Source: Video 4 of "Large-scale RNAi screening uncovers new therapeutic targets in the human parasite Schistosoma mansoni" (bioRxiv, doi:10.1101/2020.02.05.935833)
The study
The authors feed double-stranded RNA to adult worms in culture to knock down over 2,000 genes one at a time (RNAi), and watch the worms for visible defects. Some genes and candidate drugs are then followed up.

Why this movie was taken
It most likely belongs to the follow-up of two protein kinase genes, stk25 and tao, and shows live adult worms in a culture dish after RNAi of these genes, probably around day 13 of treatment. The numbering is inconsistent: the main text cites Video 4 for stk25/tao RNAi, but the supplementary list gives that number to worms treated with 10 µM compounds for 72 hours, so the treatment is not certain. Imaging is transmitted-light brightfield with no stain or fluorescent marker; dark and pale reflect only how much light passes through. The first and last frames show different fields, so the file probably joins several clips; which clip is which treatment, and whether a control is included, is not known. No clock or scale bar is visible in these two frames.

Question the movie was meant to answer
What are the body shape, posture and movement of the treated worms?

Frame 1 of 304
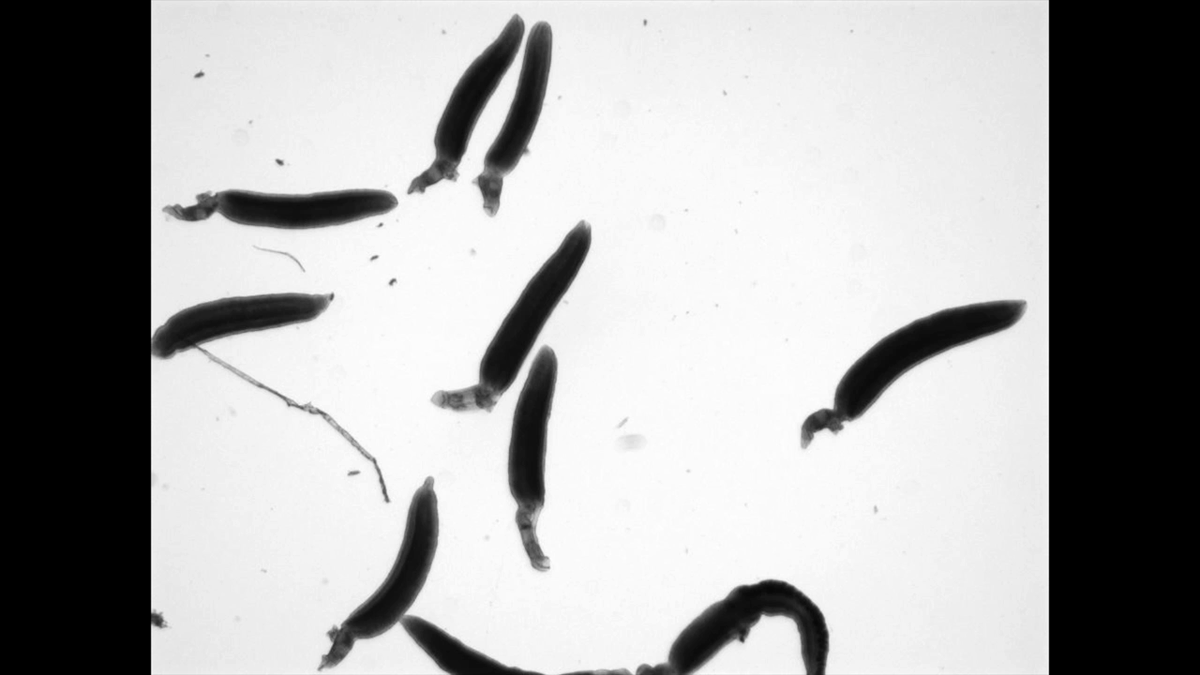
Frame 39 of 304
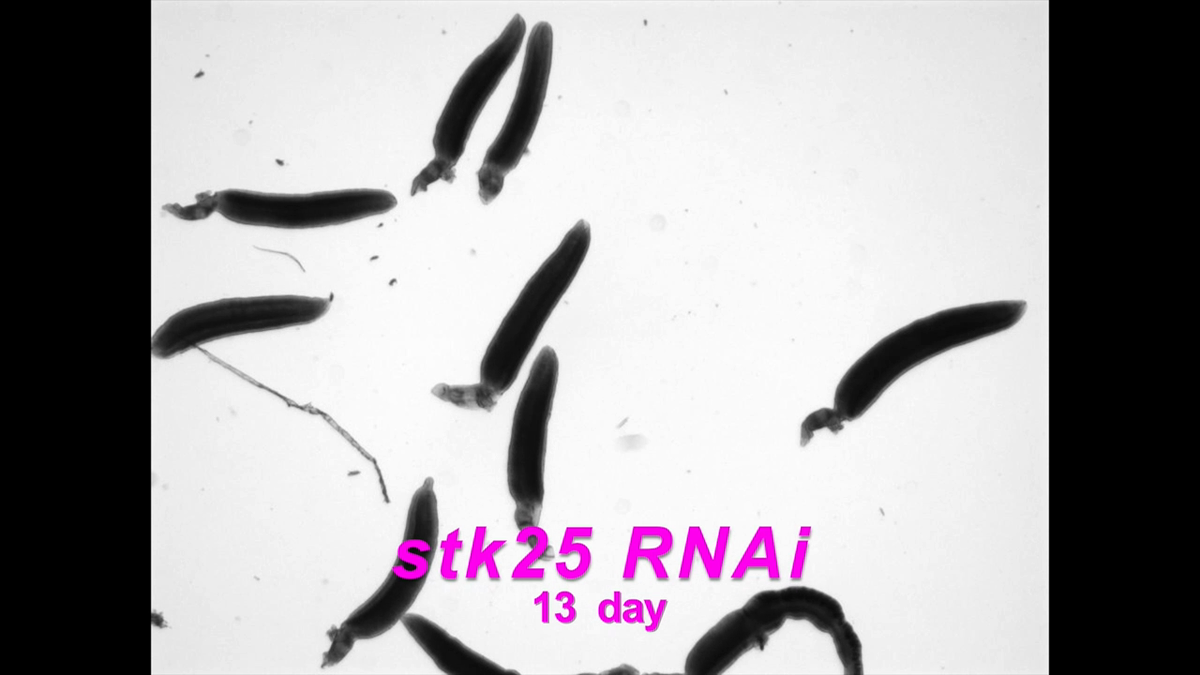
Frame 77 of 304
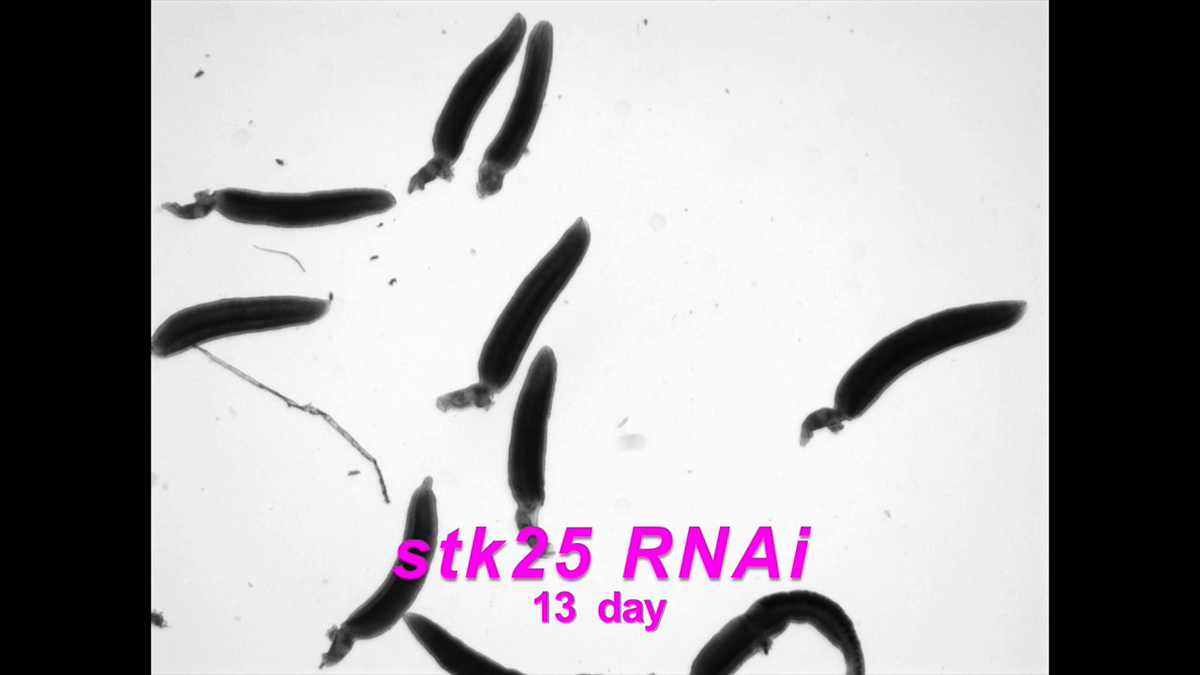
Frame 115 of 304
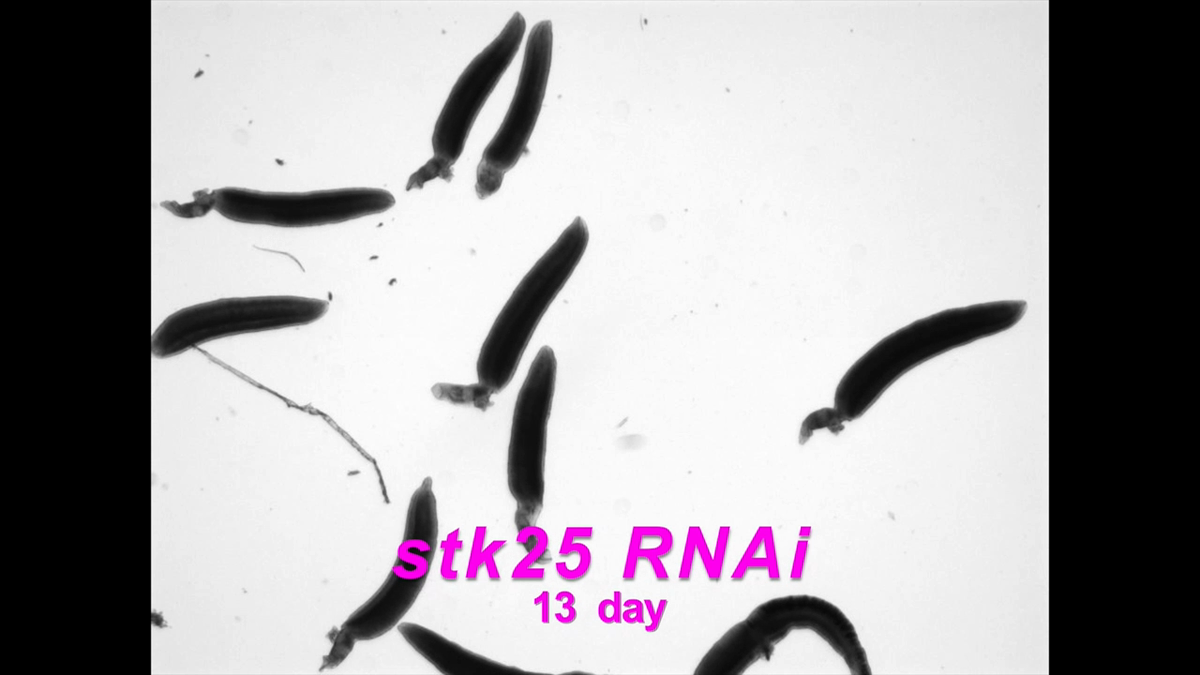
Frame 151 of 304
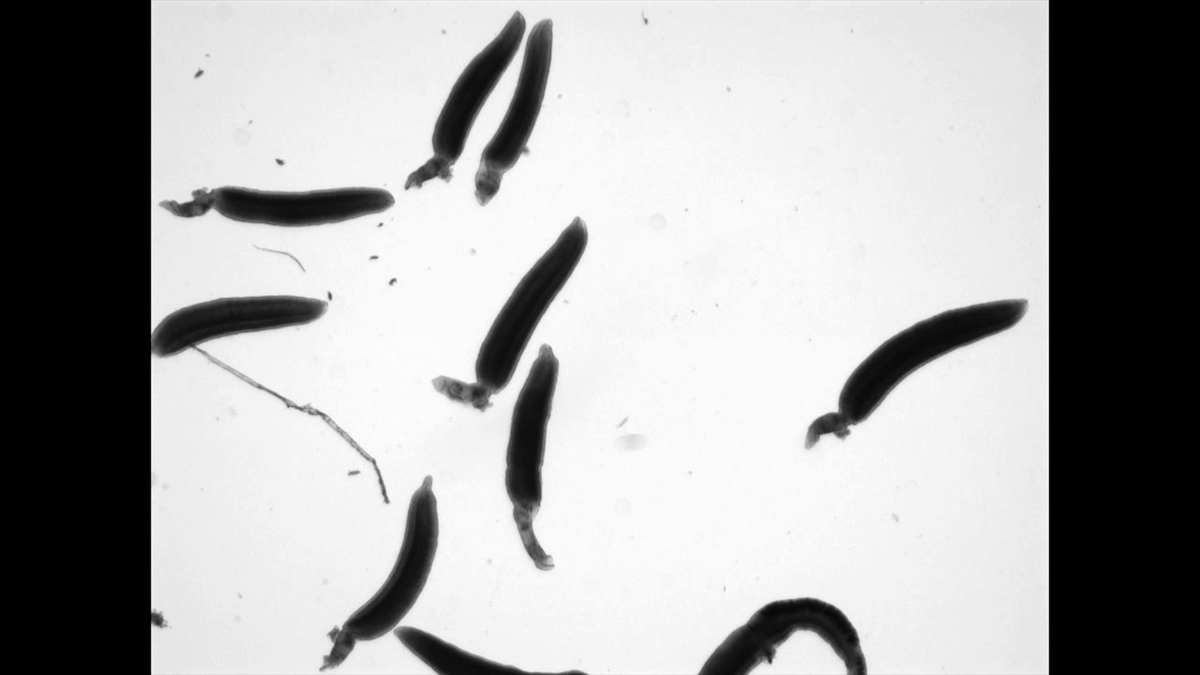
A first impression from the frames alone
The defect has a sharp anatomical border: heads still contract and re-extend while trunks stay short. Seen: in both the stk25 and tao clips, several thin pale heads bend, shorten and re-extend, while the short thick trunks behind them hold their shape and no wave enters them. Known: the body wall has circular, longitudinal and diagonal muscle along its length, and the study describes these worms as hypercontracted and paralysed. Inference: a border at the same place after two knockdowns suggests that head muscle, or its nerve supply close to the brain, depends less on these kinases or loses its proteins later. Regional anatomy could contribute.

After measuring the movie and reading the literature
Heads keep moving on paralysed, shortened worms
When either of two kinase genes is silenced in blood flukes, the body behind the ventral sucker is short and almost still while most heads go on bending and stretching, and the paper itself already reports this and links it to muscle gene messages surviving in the head.

Healthy adult schistosomes bend, stretch and crawl with the whole body wall. In this movie, labelled stk25 RNAi and then tao RNAi at day 13, the worms are short and banana-shaped. The first reader saw heads still moving on trunks that do not. That is correct for most worms, and the paper already says so.

I laid each trunk over its own first frame and measured how far the outlines of trunk and head then moved. Typical trunk shift was 2.2 pixels or less in 11 of 11 treated worms. The head moved at least twice as far as the trunk in 9 of 10 worms whose head could be measured: 5 of 5 stk25 and 4 of 5 tao. One tao head (w5) was as still as its trunk, and one stk25 head (w3) was only just above it. Trunk length changed by about 1-4% in most treated worms, against 16-20% in two control worms. Control trunks visibly bend and lengthen. These controls are from day 30, not day 13, and only two could be measured.

Two points go against the reader's wording. The sharp pale-to-dark border is also present in controls; the abnormal part is the stillness behind it. And "no wave enters" the trunks is slightly too strong: one stk25 worm narrows its tail tip from 15 to 10 pixels while widths further forward hardly change.

The paper describes "posterior paralysis" and states that the heads "retained their capacity for movement" and "partially maintained the expression of muscle-specific mRNAs". Fig. 4f shows these messages surviving in head and sucker and mostly gone behind. Fibres look normal in both regions, and muscle markers fall far more often than neuron markers. The reader's muscle idea therefore matches the authors' own correlation.

The cause is untested. The RNA-seq was done on whole worms before onset, and nothing opened compares kinase knockdown in head and trunk. Lower dependence, later loss and poorer knockdown in the head all remain possible; the nerve version has weaker support.

The closest paper opened is the source itself. A published motility scale for failing worms already lists "occasional movement of head and tail". What is left as new is only the measurement and the possible sparing of the tail tip, with one clear and one possible case among 14 tails. Close filming of tails beside day-13 controls, with in situ hybridisation of tails, would test it.

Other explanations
1. Unequal knockdown: dsRNA depletes the kinases less in the head. No regional kinase measurement seen in the text or figures opened; not excluded; about 0.17 as main reason. 
2. Nerve supply: nerve input near the brain survives better. Few neuron markers fall, but that is whole-worm and not regional; about 0.06. 
3. Regional anatomy or ordinary rest: the pale head/dark trunk boundary exists in controls, so the visible border alone is no defect. Control trunks do move, though only 2 worms, at day 30; about 0.06. 
4. Artefact: text, doubled frames, drift and thresholds spoil some numbers but cannot move heads against aligned trunks; under 0.02.

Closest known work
Nearest: the source preprint 10.1101/2020.02.05.935833 (opened): same genes, day and movie, same head-versus-posterior contrast, same muscle-message link; only our movement measurement and the tail-tip remark are added. PMC9674609 (CaMKII in S. mansoni, opened at passages): its motility scale has "minimal activity, occasional movement of head and tail", so movement limited to the ends is a known class; different gene, no regional mRNA comparison. PMC12415213 (later genome-scale screen, keyword-searched within; no match for stk25, tao, paralysis or muscle). PMC6901322 (praziquantel, abstract only): spastic paralysis by calcium entry, a different cause. The journal version was tried under an id recalled from memory and was not available.

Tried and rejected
Whole-frame differences cannot separate head from trunk and are dominated by compression noise and doubled frames. The first tracker failed for stk25 w8 and control w2 under text. The overlap measure penalises small heads and jumps with segmentation; replaced by outline shift in pixels. The stk25 w7 head value in a check (45.9 px) is caused by text and is not counted. A width kymograph of stk25 w7 merged with a neighbour and its apparent tail loss was rejected. A mid-trunk waist in tao w1 was tested as a contraction wave: it stays in place and changes only from 30 to 32 px.

